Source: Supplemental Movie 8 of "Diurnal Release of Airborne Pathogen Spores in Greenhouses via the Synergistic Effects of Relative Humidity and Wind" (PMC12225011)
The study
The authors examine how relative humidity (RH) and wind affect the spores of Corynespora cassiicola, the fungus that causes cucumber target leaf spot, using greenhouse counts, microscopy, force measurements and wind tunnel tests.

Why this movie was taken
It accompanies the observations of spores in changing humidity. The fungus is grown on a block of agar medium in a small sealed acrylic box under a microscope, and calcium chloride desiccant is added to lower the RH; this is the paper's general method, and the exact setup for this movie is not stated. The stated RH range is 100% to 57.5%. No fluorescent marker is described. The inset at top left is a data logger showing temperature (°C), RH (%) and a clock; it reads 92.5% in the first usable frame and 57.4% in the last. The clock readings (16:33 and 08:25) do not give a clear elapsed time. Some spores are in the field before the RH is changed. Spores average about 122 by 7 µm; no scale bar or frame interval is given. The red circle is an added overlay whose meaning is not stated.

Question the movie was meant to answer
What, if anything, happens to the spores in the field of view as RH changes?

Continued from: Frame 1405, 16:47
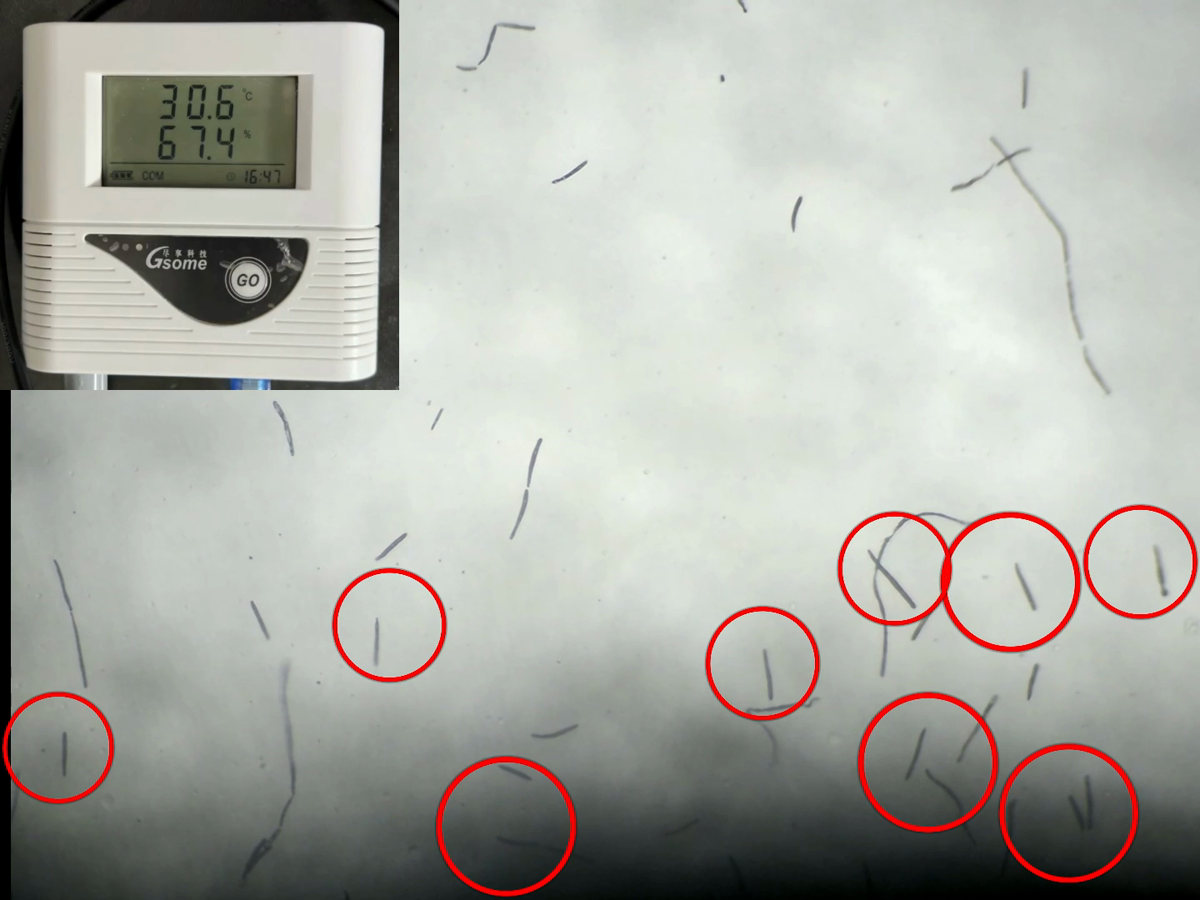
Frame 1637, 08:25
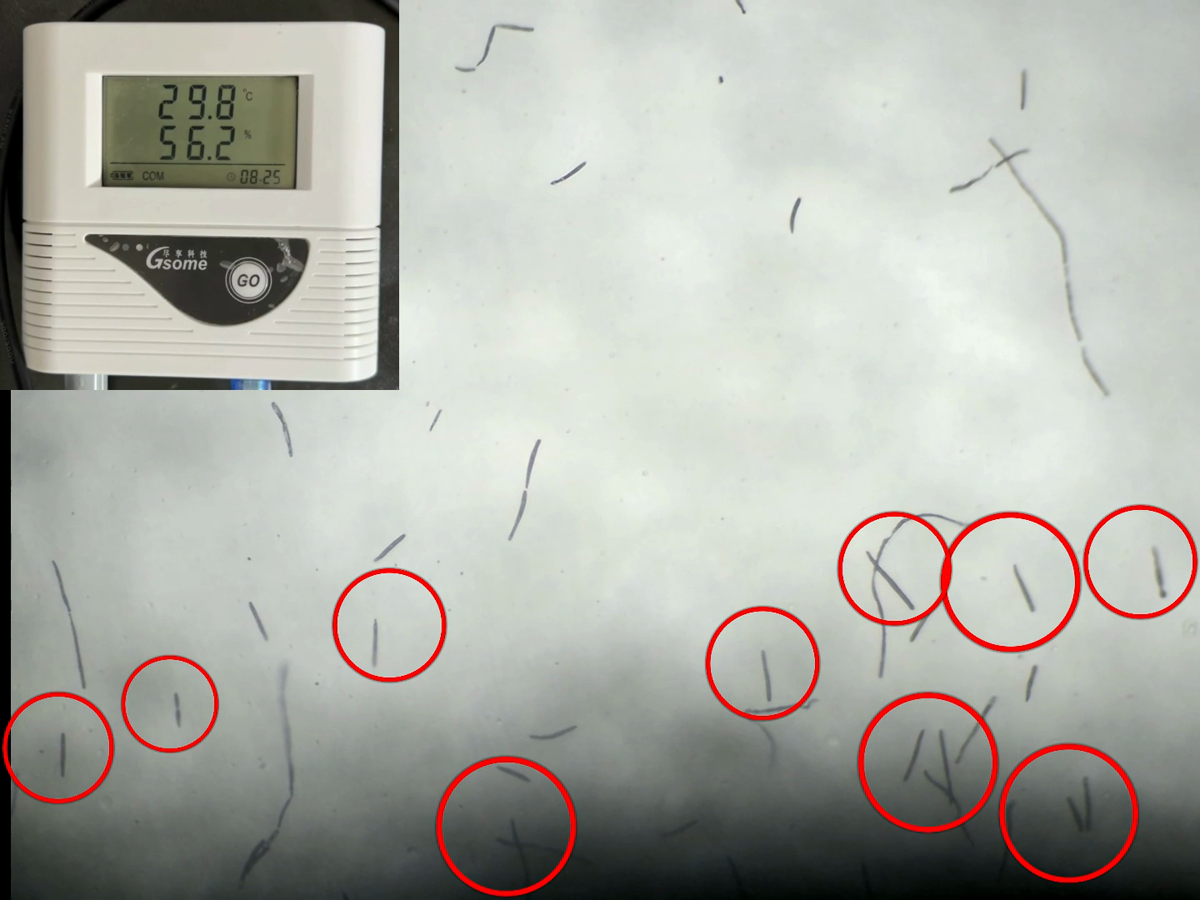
The colony probably releases another burst of conidia as strong drying resumes, bringing the arrivals to ten. Two come to rest near the colony edge, one at 67.3% RH among dim bodies, the other at 65.6% beside the earlier rod and curved filament. After a near-pause around 64%, a third, shorter conidium lands farther along at about 60.4%, in the midst of a steep fall to 56.2%. The earlier quiet was therefore a gap between bursts, not exhaustion.

Temperature drops from 30.6 to 29.8 °C, which alone would raise RH, so the air has lost roughly a fifth of its vapour. Fresh strain at weakened scars fits this timing. Handling fits part of it too: a shadow lies on the logger as the first of the three lands, and others pass shortly before the steep fall and the third landing. Desiccant was probably being added, so drying and disturbed air cannot be separated here.

Nine of the ten now point roughly away from the colony, unlike the mixed older rods. Conidia that travel a short way may keep the outward direction of their conidiophores; airflow or charge could also align them. None lifts off, even below 60% RH.

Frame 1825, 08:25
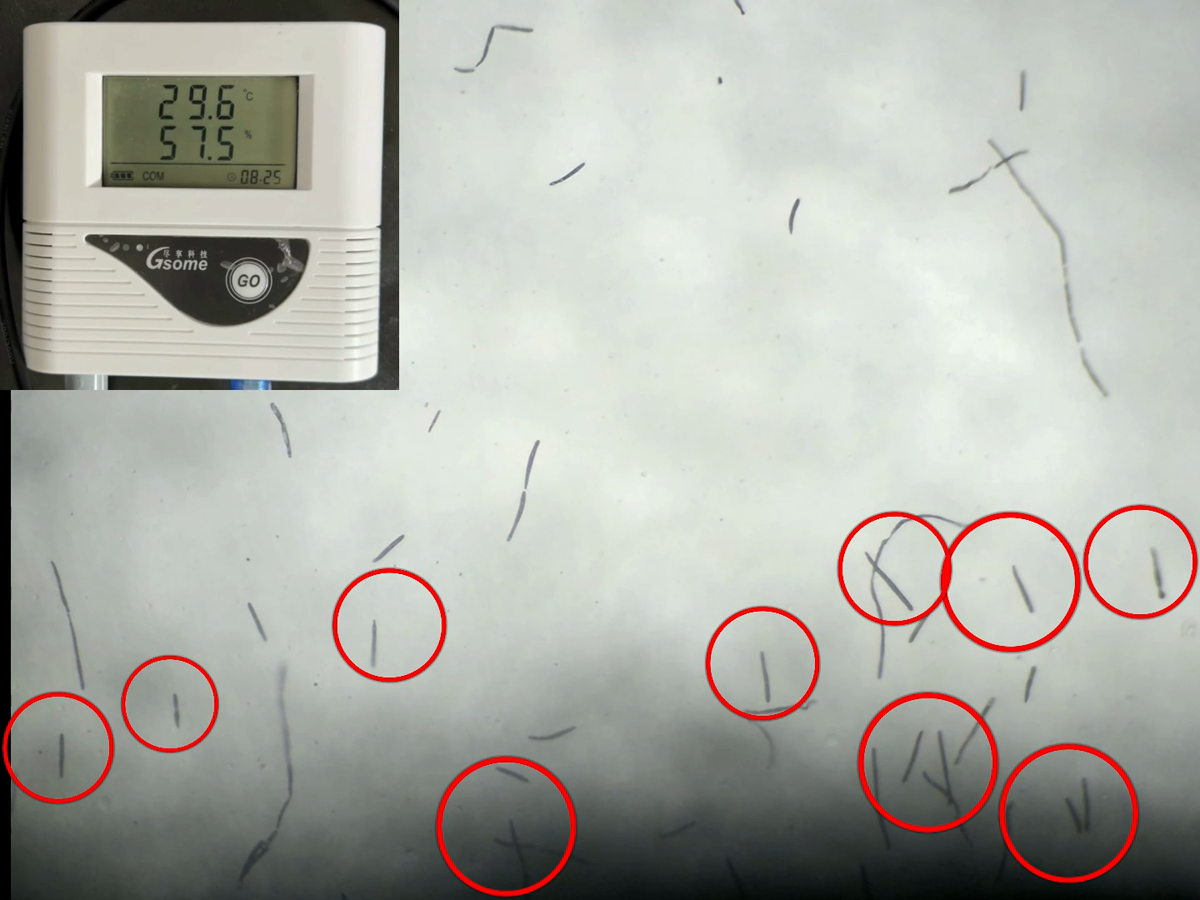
The colony probably sheds one more conidium at the very end, the eleventh arrival, as its air slowly dries again. A long, dim rod appears whole near the colony edge, just left of the crowded group of rods, at 57.5% RH. It is about one and three quarter times as long as a typical arrival and bends slightly midway, so it may be a long conidium or a short unbroken chain that came away together. It has no circle of its own, but it keeps its place and angle for the last few seconds of the view, as a deposit would and a swinging filament would not. That is too short to show lasting adhesion. It too points roughly away from the colony.

Before that, RH dips to 55.6%, then jumps to 59.7% at a steady 29.7 °C, so vapour returned to the logger's air, perhaps from the wet agar, air mixing or a brief opening of the box. Nothing lands during this rebound.

The ten earlier arrivals stay put, so neither dry air nor this small rise frees settled conidia here.

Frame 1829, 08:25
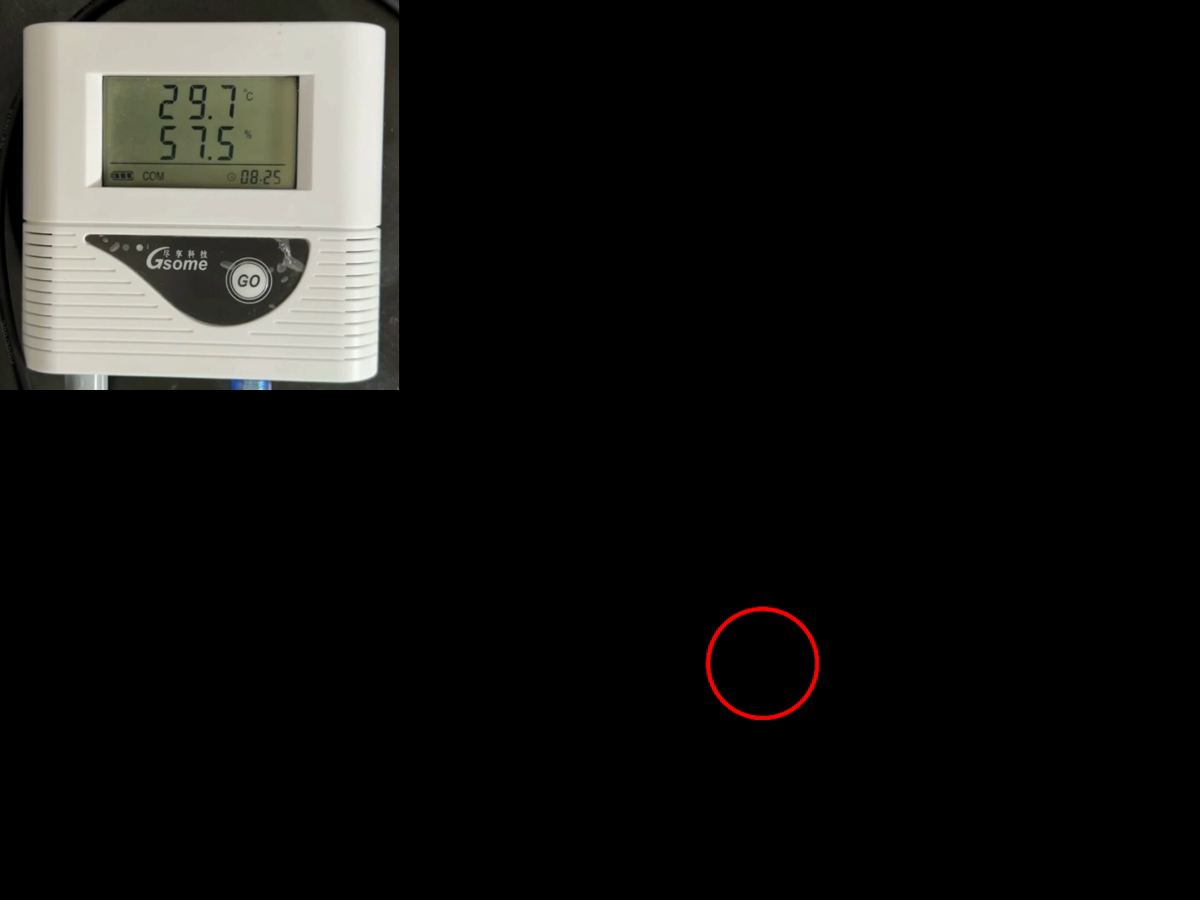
The conidia and colony can no longer be followed: the microscope view has ended, leaving only the logger, still at 57.5% RH, and one leftover circle. The blank field therefore doesn't mean that settled conidia have lifted off, and how long the eleventh arrival stays down is unknown.

Taken together, the movie shows eleven conidia landing singly or in small bursts near the colony as RH fell from about 92.5% to 57.5%, with none of the settled ones leaving. The simplest reading is that drying weakens or strains the basal scars, so the colony sheds conidia without strong wind, while dry contact forces hold those that land. Launch itself was never seen, the first landing came before bulk RH fell, and handling or air movement could have contributed. A matched culture kept humid and handled the same way would separate those causes.

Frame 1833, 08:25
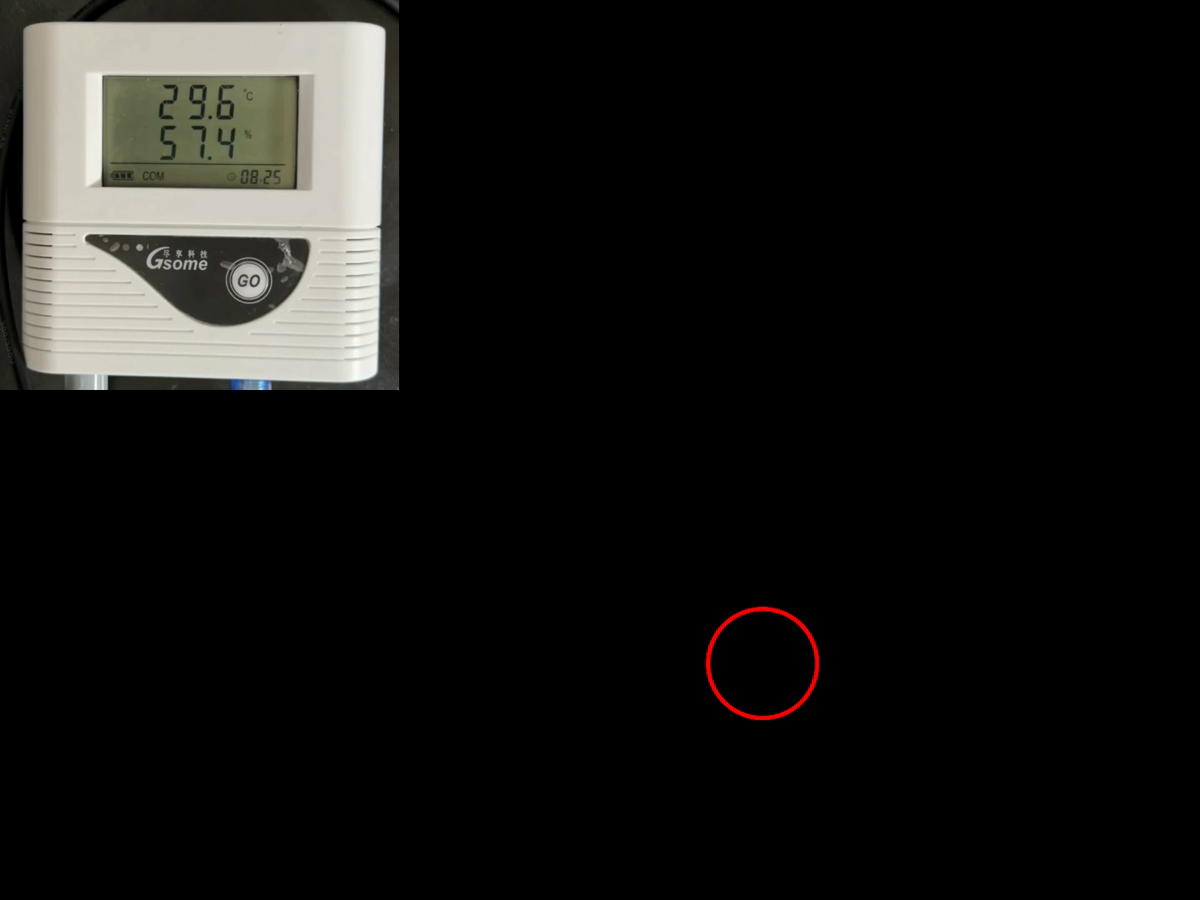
The conidia and colony remain out of view, so this interval adds nothing about release, adhesion or wall shape. Only the air can be followed: RH slips from 57.5% to 57.4% and temperature from 29.7 to 29.6 °C. Cooling alone would raise RH slightly, so the air may still be losing a trace of water vapour, but steps this small are at the limit of the logger's display. Desiccant uptake and evaporation from the agar are probably close to balance.

Any conidia still on their conidiophores would now feel little new drying strain, though walls and scars that lag behind the air could go on losing water. Whether that frees more of them can't be seen here. The evidence therefore stays at eleven landings, the last followed only briefly, and no settled conidium seen to lift off.

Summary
*Corynespora* conidia sit on conidiophores, held by narrow basal scars until these fail. Drying probably strains or weakens the scars, and conidia then settle nearby and adhere.

At 16:33–16:34, in air at about 92.5% RH, the conidia already shed stayed in place and none landed. Before bulk RH fell, the hook, the V-shaped body and the long filament bent, the two-part rod narrowed at its broad end, and most of the probable droplets faded. One conidium then landed at 92.5%, and two more at 92.3% and 92.1%, all within about a minute of 16:34. A fourth followed at 16:36 (85.3%), a pair some ten seconds apart soon after 16:38 (78.0 and 77.7%), and a seventh near 16:46 (69.2%). Three more landed between 16:47 and 16:49 (67.3, 65.6 and 60.4%), and an eleventh, longer one at 16:51 (57.5%), seconds before the view ended.

Landings came singly or in small bursts separated by lulls. No settled conidium visibly left, so contact forces were enough to hold them without strong wind. The colony's dark margin meanwhile drew back by roughly one conidium length, as a shrinking agar block would.

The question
The movie answers this partly. It clearly shows new conidia reaching the field as RH falls: none of the first three marked sites is filled at 16:33, three arrivals are down by 16:36, six by 16:41, seven by 16:47 and eleven by 16:51. Conidia already down do not lift off. Some narrow early, but they change little more over the larger fall, so drying adds spores rather than relaunching them.

It doesn't show that drying causes release. The colony is too dark to see detachment, the first landing preceded the bulk RH fall, and ripe conidia of this fungus also fall at 100% RH (PMC9687187). Shadows on the logger suggest handling around the steeper RH falls; one coincides with the eighth landing and another just precedes the tenth, although most landings have no strong shadow at that moment. The humid baseline lasts only about a minute. The final blank frame says nothing about the spores.

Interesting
1. Ten of eleven arrivals point roughly away from the colony, unlike the older rods. They may keep the outward direction of their conidiophores over a short flight, or charge or airflow may align them. I am fairly sure of the pattern, but not of its cause. High-speed imaging with an ionizer, or with the block rotated relative to airflow, would test it.

2. The hook, the V-shaped body and the long filament bend before the logger registers drying, as the probable droplets fade, then largely stop. Local drying may lead bulk RH, or water bridges may let go. I am fairly sure of the timing, less of the mechanism. A humidity microsensor beside the colony and repeated wetting and drying would help; reversible bending would favour wall water.

3. A pale gap between two segments of a chain-like body sharpens within seconds at about 16:34, while RH still reads about 92.5%, as the two-part rod's broad end narrows to about three quarters of its width. Chain junctions may be shrinking or separating, which could produce smaller dispersal units; in the study's Supplemental Movie 1, a junction between chained spores parts after the droplets have gone. Confidence is moderate for the timing and low for separation here, because evaporating water films also change width and contrast. Higher magnification with a wall stain, or gentle airflow to see whether the segments part, would test it.

